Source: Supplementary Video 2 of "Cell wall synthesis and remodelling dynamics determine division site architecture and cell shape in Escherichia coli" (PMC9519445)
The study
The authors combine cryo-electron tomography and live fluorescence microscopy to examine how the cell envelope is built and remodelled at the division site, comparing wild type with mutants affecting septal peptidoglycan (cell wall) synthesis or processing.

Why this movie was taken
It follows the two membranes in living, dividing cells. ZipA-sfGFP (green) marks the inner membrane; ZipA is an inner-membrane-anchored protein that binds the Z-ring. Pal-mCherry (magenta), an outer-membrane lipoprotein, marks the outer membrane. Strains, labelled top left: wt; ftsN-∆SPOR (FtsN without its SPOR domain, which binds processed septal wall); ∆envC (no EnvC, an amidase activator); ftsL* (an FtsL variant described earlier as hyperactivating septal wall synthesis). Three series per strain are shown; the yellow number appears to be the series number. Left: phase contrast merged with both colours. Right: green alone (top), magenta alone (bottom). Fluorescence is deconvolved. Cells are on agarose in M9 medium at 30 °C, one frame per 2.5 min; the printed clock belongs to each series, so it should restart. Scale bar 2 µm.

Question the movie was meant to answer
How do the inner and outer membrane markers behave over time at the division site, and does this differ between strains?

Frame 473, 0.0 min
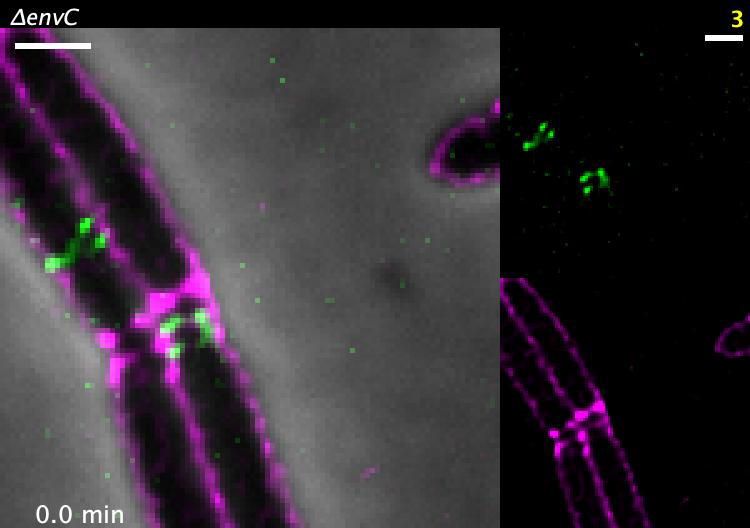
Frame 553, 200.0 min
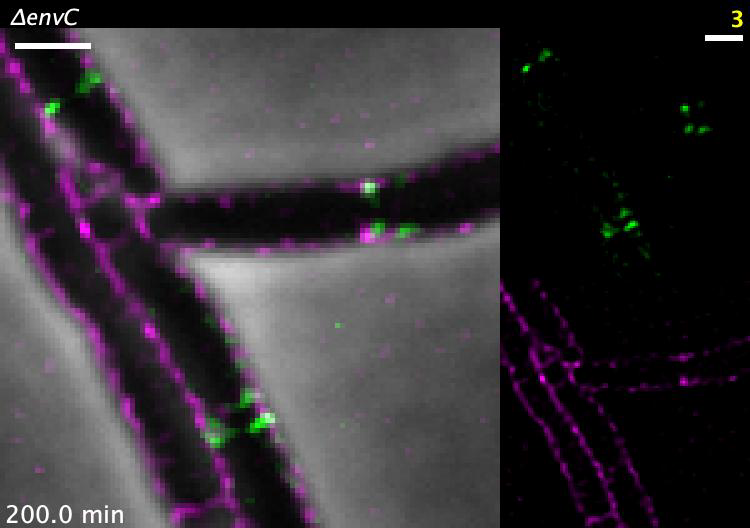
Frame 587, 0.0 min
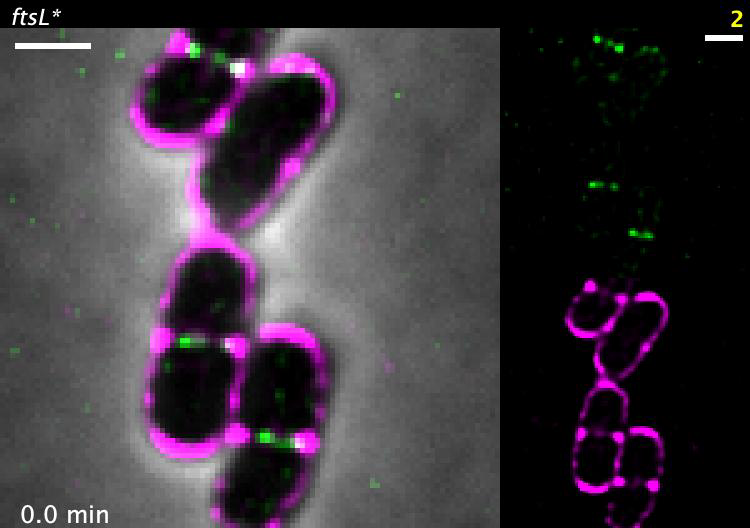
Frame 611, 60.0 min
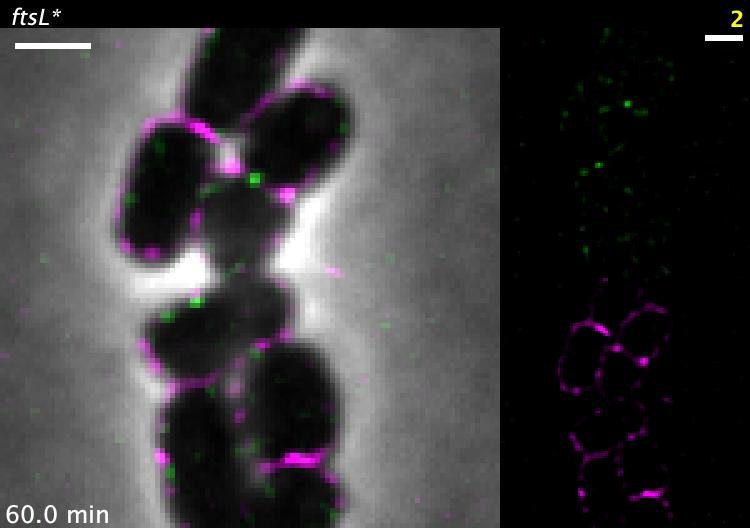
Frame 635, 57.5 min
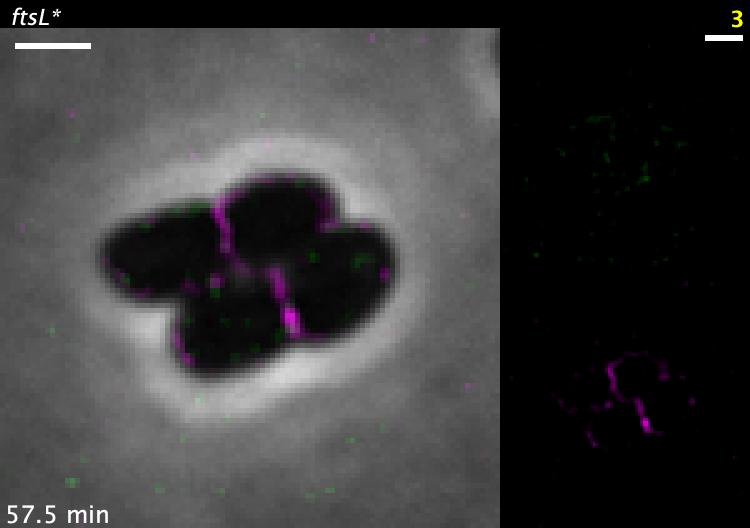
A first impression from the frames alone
ZipA moves about 1 µm along the cell, apparently leaving Pal at the original ring site. Seen: at 180 min ZipA and Pal coincide at one band. At 200 min ZipA is at that site and just beside it. At 220 min ZipA is roughly 1 µm farther from the blocked pole, while Pal spots remain near the old position. The pole, pressed against the chain, scarcely moves, so drift of the whole cell is unlikely. Inference: the Z-ring may abandon one site and reassemble next door while Pal stays bound to wall already modified there. Repeated hopping could produce the doubled rings in this strain and spread unfinished septal wall over a zone. The notes describe alternating single and paired bands, but not Pal being left behind.

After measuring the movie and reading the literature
Division rings switch between neighbouring sites without EnvC
In two division rings of one E. coli series lacking EnvC (an activator of wall-trimming enzymes), the inner-membrane ring marker switched between two sites 0.5 to 1 micrometre apart while an outer-membrane marker stayed strongest at the first site.

What is missing comes first. The movie is one focal plane of ZipA, not FtsZ, with no wall label; a tilted or helical structure, the role of EnvC and the state of the wall at the vacated site cannot be tested. The effect was measured in 2 rings, both in ∆envC series 3. Series 2 showed no second band in 24 frames and series 1 only 2 in 16.

The reader saw ZipA move about 1 µm and leave Pal behind. In the straightened kymograph of that cell, a second ZipA band appears 0.7-0.8 µm from the first at 155-175 min, is nearly gone at 180-190 while the first is bright, returns at 200, and carries most ZipA at 220 min. Pal stays at the first site. So the markers do part company, but ZipA changes between two sites instead of moving once. The final departure is one frame, and a similar dip at 210 min reversed.

A second ring gave longer separation: in 4 of 4 frames at 125-140 min ZipA lay about 0.5 µm away, with 13 at the old site against 183-189, and Pal 91 against 57-60. ZipA then reappeared at the old site. At 145 min it passed an intermediate position on a slanted band, so part of this may be sliding or tilting. Pal is enriched at the first site but not confined to it: it has a shoulder toward the new site in the side cell, and reached 77 against 98 in the second ring.

The same rule found 0 of 33 wild-type frames and 1 of 19 ftsN-∆SPOR frames with a second band, in shorter and blurrier kymographs. ZipA spots about 1.05 µm apart five minutes before loss argue against closure of the inner membrane, though that measure is noisy. Drift and misregistration are too small. Diagonal ZipA and malformed rings in Video 6 keep a helical structure as the main rival, at about 25%.

The source paper already reports unstable, closely spaced and aborted division sites with poorly condensed ZipA in this strain. Its example doublet has Pal at both bands, spaced near 0.35 µm in the population. I found no reversible ZipA switching with Pal left behind in what I read, but Fig. 1 and Extended Data Fig. 5 were not opened. FtsZ ring repositioning in filaments is known from an abstract, and slow Pal from an opened paper.

My view: a modest addition to the paper's instability claim, limited to two rings. The cause of Pal's retention is untested, and re-use of the Pal-poor site shows that Pal is not required. The decisive test is fast 3D imaging of FtsZ and Pal with a wall pulse, over many ∆envC and wild-type cells.

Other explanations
1. One tilted, helical or lock-washer ZipA structure sampled in one plane; about 25%. For: diagonal ZipA at 140 and 155 min, intermediate position and slanted band at 145 min in the second ring, malformed ∆envC rings in Video 6. Against: two spot pairs in the side cell, the second nearly absent at 180-190 min (8-31) and then back; by eye the second ring's band at 130 min lies across the chain axis. A helical intermediate fits the best explanation too.
2. Normal order in ∆envC: inner membrane closes, ZipA leaves, Pal lingers; about 7%. For: the paper reports IM constriction much shorter than OM. Against: edge-spot separation at the first site 1.05 µm at 215 min vs 1.37 at the new site; ZipA reappears. Caution: this separation is noisy (0.34-1.13 µm over the series, no steady trend), so it argues only against full closure.
3. Focus, bleaching or deconvolution flicker; about 5%. Green varies frame to frame, and could make single-frame lows at 165 and 210 min. Against: opposite changes under 1 µm apart.
4. Drift or growth; under 3% for the main effect, but may explain the band spacing growing from 0.75 to 1.0 µm.
5. Channel misregistration; under 1%. A 0.15-0.2 µm Pal-ZipA offset from about 160 min is real in the data and unexplained; it is too small for the effect.

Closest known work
Nearest paper opened: PMC9519445 (source, passages). Same: ∆envC, neighbouring sites, instability, one site aborted. Left as new: reversible ZipA occupancy of two sites with Pal staying strongest at the first, in two rings.
PMC9233674: NOT opened, abstract only. Unstable, dynamic repositioning of FtsZ rings in uropathogenic E. coli filaments; same kind of ring behaviour, different setting; its full text might narrow the novelty further.
PMC7343993: opened, passages. FtsEX ATPase mutant blocks constriction; a rare Z ring that disappears; no neighbouring reassembly in passages read.
PMC7066135: opened, passages (abstract). Pal slow through wall binding and deposited at septa by Tol; explains retention; no switching rings.
PMC4388696: opened, passages. Without ZapA/ZapB the FtsZ ring breaks up; no vacated Pal site in passages read.
PMC8163987: opened, but search words not found; abstract: yhcB deletion gives abnormal FtsZ rings and septa.

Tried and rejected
A single 1 µm move (second band already present at 155, gone 180-190, back at 200). Full inner-membrane closure at the first site (ZipA spots 1.05 µm apart, though the measure is noisy). Pal as a requirement for re-occupation (Pal-poor site re-used). A shared, conserved ring pool (sum varies threefold; dropped as a claim). Phase-derived local width at the ring discarded, because ZipA brightness contaminates it. Fixed-axis kymographs: too blurred for tilted or overlapping cells, used only as screen and controls. At 110 min the call-16 tracker took a wrong position (original 39; a check shows a strong ring), so that value was not used. A third ring near minicell-like bodies at 0-20 min seems to alternate by eye, not measured and not counted.

